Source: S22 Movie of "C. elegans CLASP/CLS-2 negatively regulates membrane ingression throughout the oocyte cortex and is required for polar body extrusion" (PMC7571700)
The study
The authors film live C. elegans oocytes to ask how the meiotic spindle relates to the contractile ring that pinches off the first polar body, comparing controls with oocytes lacking CLS-2 (a CLASP-family, microtubule-associated protein), KLP-18 or MEI-1.

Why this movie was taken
It shows two contractile ring proteins together in one oocyte from a homozygous cls-2(or1948) mother (putative null allele); a control is in a separate movie. The oocyte was cut out of the worm and filmed during meiosis I. Green is mNeonGreen::ANI-1 (anillin). Magenta carries two markers, NMY-2::mKate2 (non-muscle myosin II) and mCherry::H2B (chromosomes), so colour alone does not separate them. Panels appear to be green alone, overlay, magenta alone. Each frame is a spinning disk confocal z-stack (1 µm steps), projected in 3D and rotated to look down on the ring region. Stacks were taken every 10 s; 28 frames, no printed clock or scale bar.

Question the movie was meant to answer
How are ANI-1 and NMY-2 arranged relative to each other and to the chromosomes over time in this mutant oocyte?

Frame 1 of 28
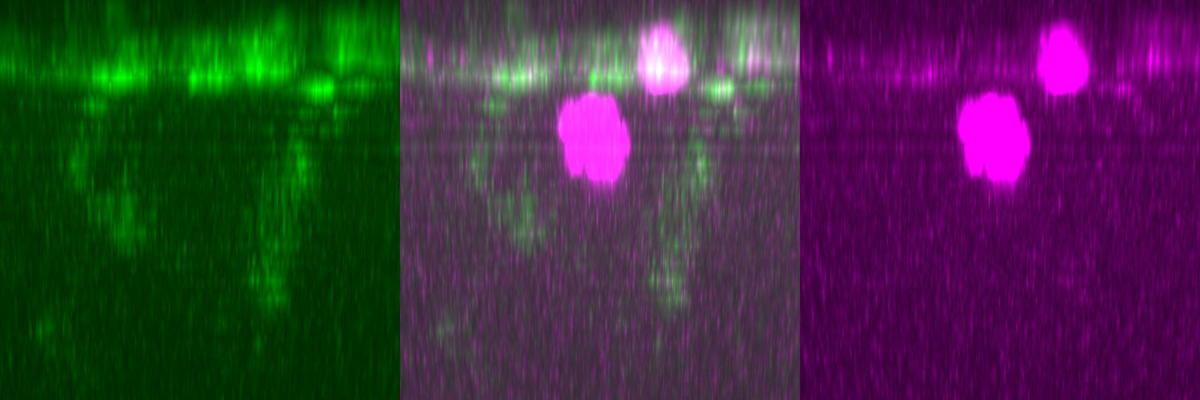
A worm oocyte must discard half of its homologous chromosomes into a tiny first polar body. In normal meiosis I, a small acentrosomal spindle sits at the cortex, and an actomyosin ring assembles in the cortex above it. This ring sinks past the outer chromosome set and closes between the two sets. NMY-2 supplies contractile force; ANI-1 scaffolds myosin, actin and septins, and other work shows it helps turn the ring into a tube around the spindle midzone. CLS-2 stabilises spindle microtubules. The test here is whether the ring can assemble, hold its shape and settle around one chromosome set without it.

ANI-1 is already concentrated in the cortex, so contractile assembly has begun. It forms a bright, patchy band with two fainter arms, outlining a wide, open ring with no visible far side. That gap may be real, or it may reflect signal lost along the stretched z axis. NMY-2 is weaker, in scattered patches along the same band and barely detectable along the arms.

The two intense compact masses are almost certainly H2B-labelled chromosomes: a larger one between the arms and a smaller one against the band. Their unequal size suggests abnormal partitioning, probably from a defective spindle, but one frame cannot show whether they separated in anaphase or were never together.

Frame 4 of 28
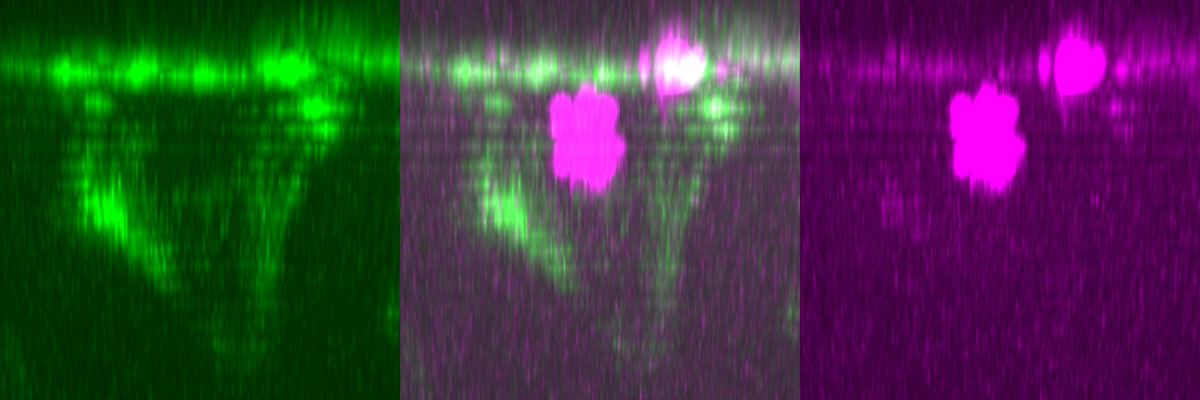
The oocyte is filling in its contractile ring faster than it is constricting it. Over about 30 s, ANI-1 builds up steadily along the arm farther from the small chromosome mass, which becomes a dense segment slanting inward. Faint ANI-1 now also extends the opposite arm toward it, nearly joining the two. This favours the earlier gap being partly real, a stretch of ring still being assembled. Along the near band, ANI-1 gathers from a hazy layer into brighter foci, as expected if scaffold and actomyosin are clustering, though a small cortical movement could contribute.

The opening narrows little overall. NMY-2 begins to show faintly beside the densest new ANI-1, so myosin probably joins the same segment, with its weak signal hiding earlier arrival.

The larger chromosome mass remains inside the outline, while the smaller stays at the band. They shift in opposite directions, which increases their separation by roughly 15%, so whole-oocyte drift does not explain it; weak anaphase movement or local cortical flow could. A small, separate body now shows at the flank of the smaller mass, probably a chromosome only loosely held there, although NMY-2 shares its channel. The ring is not clearly centred between the two sets.

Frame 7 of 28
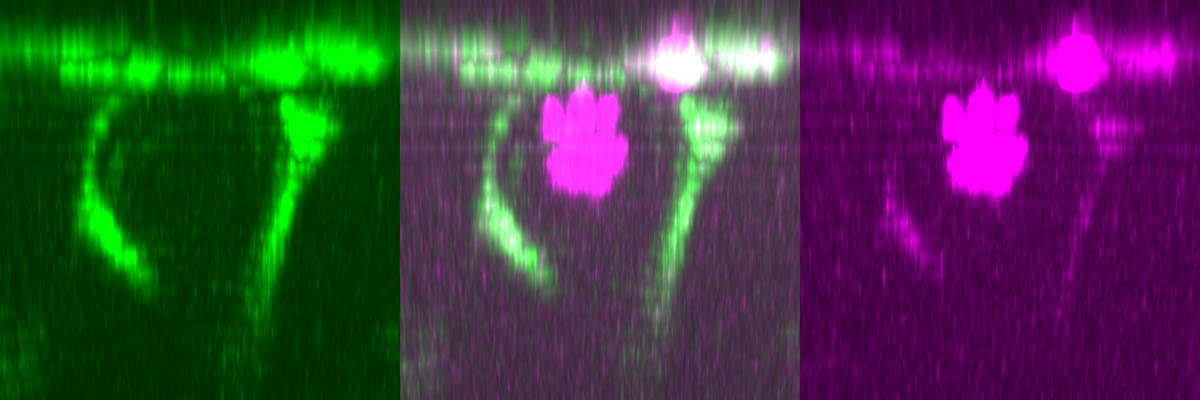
The contractile ring is now compacting. Over these 30 s, the diffuse ANI-1 along the arm nearer the small chromosome mass draws into a narrow, bright cable, while the opposite arm sharpens into a curve reaching back toward the near band. Haze inside the outline clears as the arms brighten, consistent with cortical flow and filament bundling, although local recruitment and loss could look the same.

NMY-2 strengthens along the farther arm, appears as a thin line within the new cable, and brightens in the near band beyond the small mass. It overlaps ANI-1 at this resolution, so the two probably share one bundled network that can form without CLS-2.

Bundling does not produce constriction. The ANI-1 peaks of the two arms instead move apart by about a fifth across the middle and far part of the opening, while nearer the band their spacing barely changes. The arms could be pulled outward by tension in the surrounding cortex, or inner ANI-1 could be lost while outer ANI-1 is gained. The faint ANI-1 that earlier seemed to bridge the far gap has faded rather than filled in, so closure there is not established. The larger chromosome mass becomes more lobed but remains inside, with the smaller at the band and no clear further separation.

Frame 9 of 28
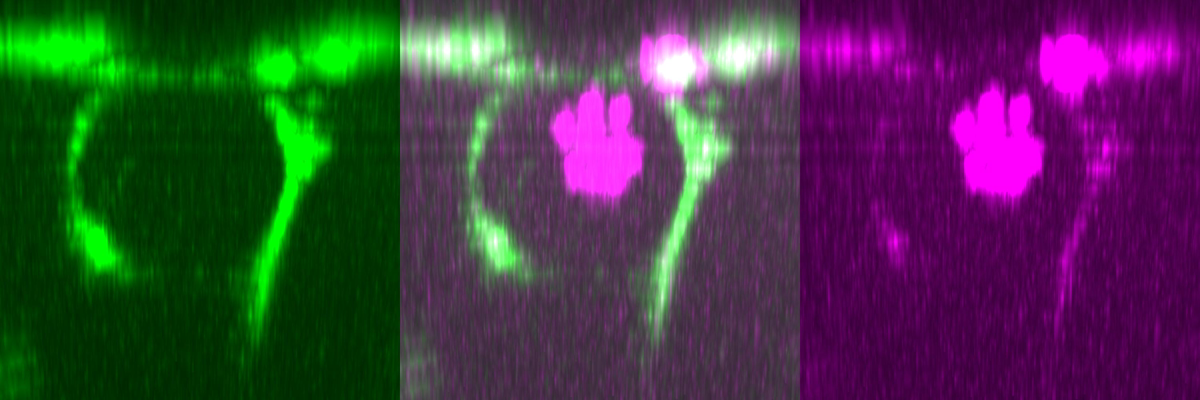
The oocyte is redistributing its contractile network around the ring rather than closing it. Along the near band, ANI-1 thins progressively to a faint line where the band spans the opening, while ANI-1 and some NMY-2 build up beyond the farther arm. Lateral cortical flow would explain this, as would local loss paired with new recruitment. If the band is part of the ring, its near side is becoming the weak stretch.

The cable beside the small chromosome mass brightens and bends, and NMY-2 now follows more of its length, strengthening the case for a shared network. The farther arm instead shortens its dense segment to a compact focus containing both proteins. Uneven tension could produce this, but the arms do not approach each other: the farther one shifts outward and widens the opening by roughly another tenth, while the cable hardly moves.

The larger chromosome mass resolves into finger-like lobes, probably individual chromosomes, and moves toward the cable and the smaller mass. The two masses are coming back together, which argues against sustained anaphase separation.

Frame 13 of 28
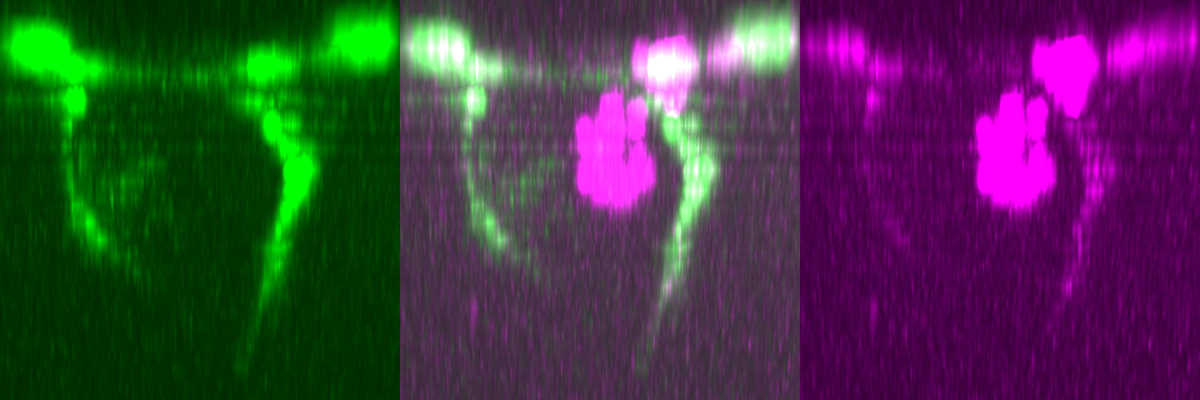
The ring is being remodelled without closing. Ten seconds into this interval the farther arm curls at its free end and a thin ANI-1 thread spans the far side, so ANI-1 outlines a nearly complete ring for a moment. The thread then fades and the arms do not converge, so a continuous outline was not enough to start closure. Over the full 40 s, the dense ANI-1 and NMY-2 focus near the farther arm's free end shrinks to a faint strand, so its compaction was transient. Meanwhile ANI-1 gathers into a bead where that arm meets the near band, with some NMY-2 there by the end. Flow toward the junction, or disassembly at one site with recruitment at the other, fits equally well.

The cable's NMY-2 peaks at about 100 s, then eases as its ANI-1 becomes patchier and it bends more, so myosin has been concentrating mainly on this one side. A weak ANI-1 wisp emerges inside the outline, possibly new cortical assembly.

The larger chromosome mass moves closer to the cable, one of its lobes begins to separate from the rest, and the smaller mass gains a taper that could be chromatin or NMY-2. Both masses crowd one side of the ring, which does not settle between them.

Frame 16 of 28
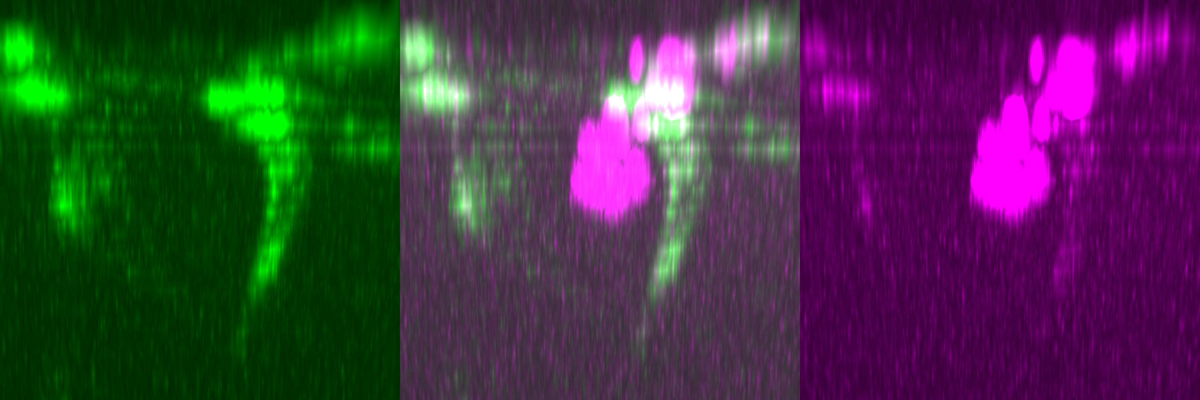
The contractile network is losing continuity and still not closing. The farther arm briefly regains ANI-1 along a short segment in the first 20 s, but over 30 s its strand all but disappears next to its junction with the near band, leaving a diffuse ANI-1 patch with faint NMY-2. The wisp noted earlier spreads and fades rather than maturing into new ring.

ANI-1 also drains from the thickest part of the cable, which straightens and becomes patchy as its NMY-2 weakens, consistent with falling tension. Meanwhile ANI-1 builds where the cable meets the band and extends sideways between the chromosome masses. Flow along the cable could feed this, but local turnover or slight movement between z planes could contribute.

The lobe separating from the larger mass now lies in the narrow gap between the two masses, touching or nearly touching both, further evidence against productive separation. The small body that had flanked the smaller mass stands clear of it; lacking ANI-1, it is probably a chromosome rather than NMY-2. ANI-1 at the interface is not evidence of a closing ring: the opening remains wide.

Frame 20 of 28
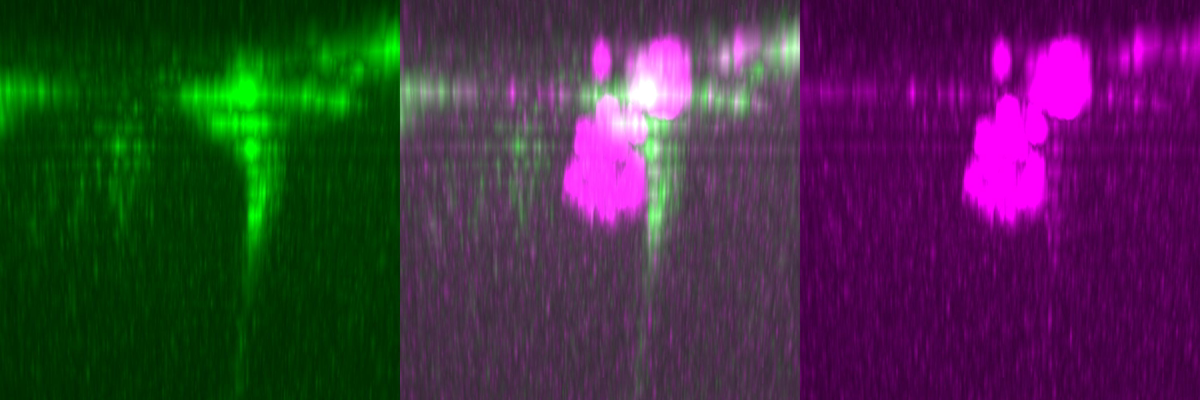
The contractile network is disassembling on one side instead of closing. Over 40 s, the farther arm's remaining ANI-1 patch breaks into faint strands inside the old outline, nearer the chromosomes, and its NMY-2 disappears. The strands could be fragments pulled inward by residual tension or weak new cortical assembly, but they never consolidate into a cable. The bead at that arm's junction first merges, then fades and spreads along the near band, with NMY-2 dimming too.

The cable survives but thins from its free end and straightens, shifting against the larger chromosome mass. With its NMY-2 barely visible, this looks more like weakening than effective constriction. ANI-1 also shrinks at the chromosome interface to a few foci, while a weaker stretch extends along the band beyond the cable, so its earlier build-up there was transient.

The lobe that had lain between the two masses settles back against the larger one it came from, while the separate small body moves farther from the smaller mass. The chromosomes are rearranging without being partitioned by a ring.

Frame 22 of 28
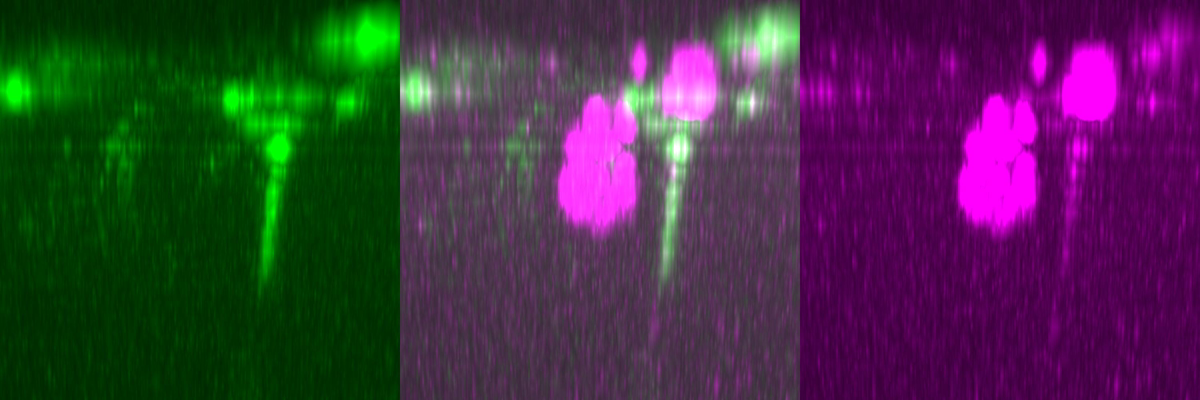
The oocyte is re-bundling its surviving cable, so my reading of steady weakening at frame 20 was premature. Within 20 s, the loosened ANI-1 draws into a slimmer strand capped by a compact bead beneath the smaller chromosome mass, and NMY-2 becomes visible again along the strand and in the bead. Myosin is probably gathering and aligning filaments here, in pulses rather than as a steady ring contraction.

The cable moves away from the farther arm's remnants, so the opening widens. The smaller mass and separate small body shift the same way, while the larger mass shifts a little in the opposite direction, opening a gap between the masses. Because the two sides move apart, whole-oocyte drift cannot explain this; local cortical flow carrying attached material is more likely. Anaphase movement cannot be excluded, but no ring closes in the gap.

ANI-1 fades around the smaller mass and collects beside a lobe of the larger one, while distant band patches brighten. Bundling therefore persists locally without an organised, closing ring.

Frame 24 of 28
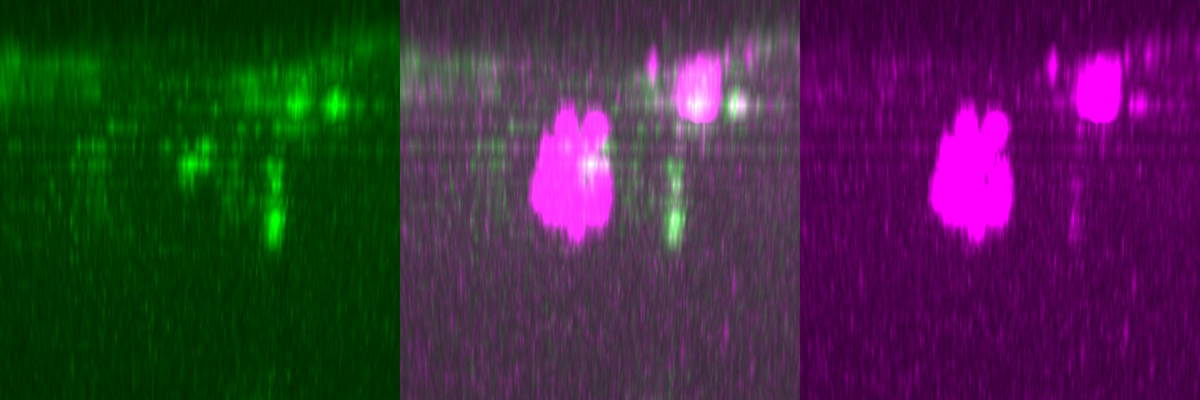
The contractile network is coming apart, so the re-bundling at frame 22 was a brief pulse and the longer trend is the disassembly I described at frame 20. Within 10 s the cable's bead beneath the smaller chromosome mass disperses, while the strand shortens from its free end but keeps its NMY-2. In the next 10 s ANI-1 drops sharply at the cable-band junction and between the masses, leaving a short fragment cut off from the band, with barely visible NMY-2. Falling RhoA activity as meiosis I ends could cause this.

ANI-1 loss is not uniform, arguing against simple bleaching: a patch grows over the larger mass, though the projection cannot show contact, and a focus with NMY-2 persists beyond the smaller one.

The larger mass moves away from the smaller, and the farther arm's remnants shift with it. Cortical relaxation or flow could carry both; late anaphase movement remains possible. No ring closes in the widening gap.

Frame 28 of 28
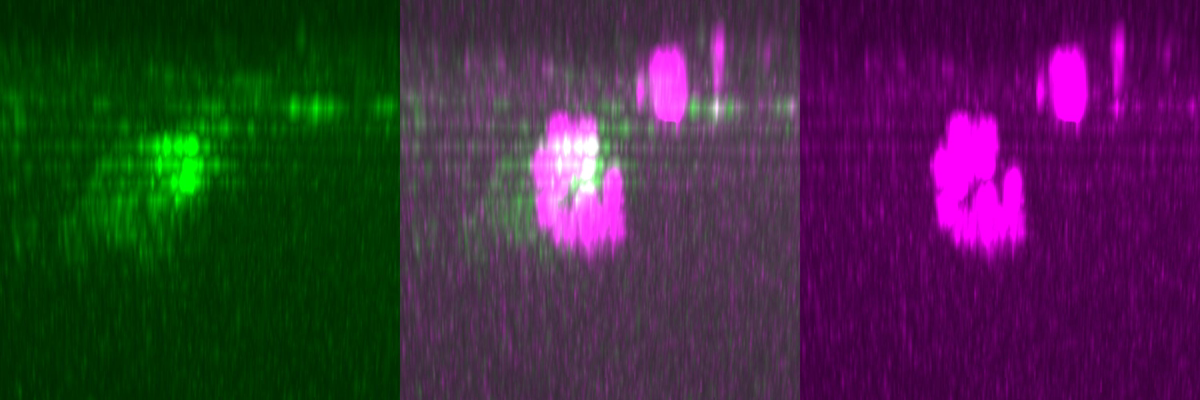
The oocyte is building ANI-1 at a new site rather than simply shutting the contractile network down, which weakens the global RhoA decline I suggested at frame 24. The isolated cable fragment breaks into faint dots within 10 s and is gone by 20 s, along with its NMY-2. ANI-1 meanwhile grows steadily over the larger chromosome mass, more than tripling over the 40 s into the brightest patch present, with a diffuse sheet spreading beside it. The sheet could be new cortical recruitment or collapsed network, possibly on a local membrane infolding. The projection cannot place the patch in depth, and saturated H2B hides any NMY-2 there.

The larger mass loosens as lobes, probably individual chromosomes, separate within it. The smaller mass moves back toward it, arguing against late anaphase separation.

Beyond the smaller mass, foci of ANI-1 persist along the band. In the last 10 s a thin body carrying H2B or NMY-2 brightens there, with ANI-1 only at its inner end; most of it is probably a stray piece of chromatin, with NMY-2 possible at the ANI-1 end. By the movie's end, no ring has closed between the masses and no polar body has visibly been pinched off.

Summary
To discard chromosomes into a polar body, a worm oocyte must assemble a cortical actomyosin ring and close it between two chromosome sets. NMY-2 contracts the ring, and other work shows that ANI-1 helps shape it. This cls-2 mutant oocyte assembled and bundled a network but was never seen to close it. At 0 s, ANI-1 marked a band and two arms around a wide opening. By 60 s, both arms had become compact cables carrying NMY-2, so bundling itself did not need CLS-2. Between 30 and 100 s the arms moved apart, widening the opening by about 40% across its middle, even though a thin ANI-1 thread briefly completed the outline at 90 s. From 80 to 190 s, the network remodelled: the farther arm broke up while the cable nearer the small chromosome mass persisted. That cable briefly re-bundled around 210 s, fragmented by 230 s and was gone by about 250 s. ANI-1 gathered over the larger chromosome mass from about 220 s to the end at 270 s. The chromosomes moved and rearranged, but no ring closed between the masses and no polar body was visibly extruded. In other work, cls-2 null spindles never become bipolar, their chromosomes fail to separate, and polar body extrusion fails in about two thirds of oocytes (PMC10569601). Poor spindle guidance or uneven cortical tension are therefore possible causes here, but this movie shows neither.

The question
The movie answers this partly. ANI-1 and NMY-2 largely share the same structures: the band and both arms (frame 7), and the cable and its bead (frame 22). Over roughly the first 160 s, at least nine tenths of the NMY-2 detectable away from the main chromosome masses lay within ANI-1, but only about half of the ANI-1 area carried detectable NMY-2, which may partly reflect its weaker signal. Early on, the larger chromosome mass lies within the incomplete outline and the smaller one at the band (frames 1 and 7). Later both crowd the surviving cable (frame 16), and the larger mass ends beneath or beside an ANI-1 patch (frame 28). In the matching control movie, the two proteins also overlap, but the ring draws in around the chromosomes and collapses to one compact ANI-1 body within about ten frames. What differs in the mutant is thus closure more than overlap. Shared colour hides NMY-2 at chromosomes, z-stretching limits depth and proof of ring gaps, and one oocyte of each kind cannot establish what CLS-2 loss causes.

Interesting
1. ANI-1 gathers over the larger chromosome mass as the cable disappears (frames 23 to 28). A second cls-2 oocyte, labelled for ANI-1, also ends with ANI-1 clustered at its chromosomes. Chromatin or spindle remnants may direct new cortical recruitment, or collapsed network may collect there. That it happens is fairly certain; contact and cause are not. Spectrally separate histone, membrane and RhoA-activity markers, with photoconvertible ANI-1, would test this.

2. The two arms have different fates: the farther one moves outward and breaks up first, while the cable near the small mass lasts and re-bundles at frame 22. The second cls-2 oocyte likewise keeps a single cable on one side. Proximity to chromosomes or spindle might stabilise it. The asymmetry is clear, but the cause is a guess. Comparing many oocytes with tubulin labelled, and cutting each arm by laser to compare tension, would help.

3. Chromatin is loosely held. A small body is already separate beside the smaller mass at frame 4 and stands clear of it by frame 16. One lobe of the larger mass detaches around frame 16 and rejoins it by about frame 20, and further lobes separate by frame 28. Probably these are individual chromosomes with weak spindle attachment; I am moderately confident. Small bodies also lie beside the main mass in another cls-2 oocyte in which H2B alone has this colour. Tracking H2B in its own colour with tubulin and kinetochore markers would test it.

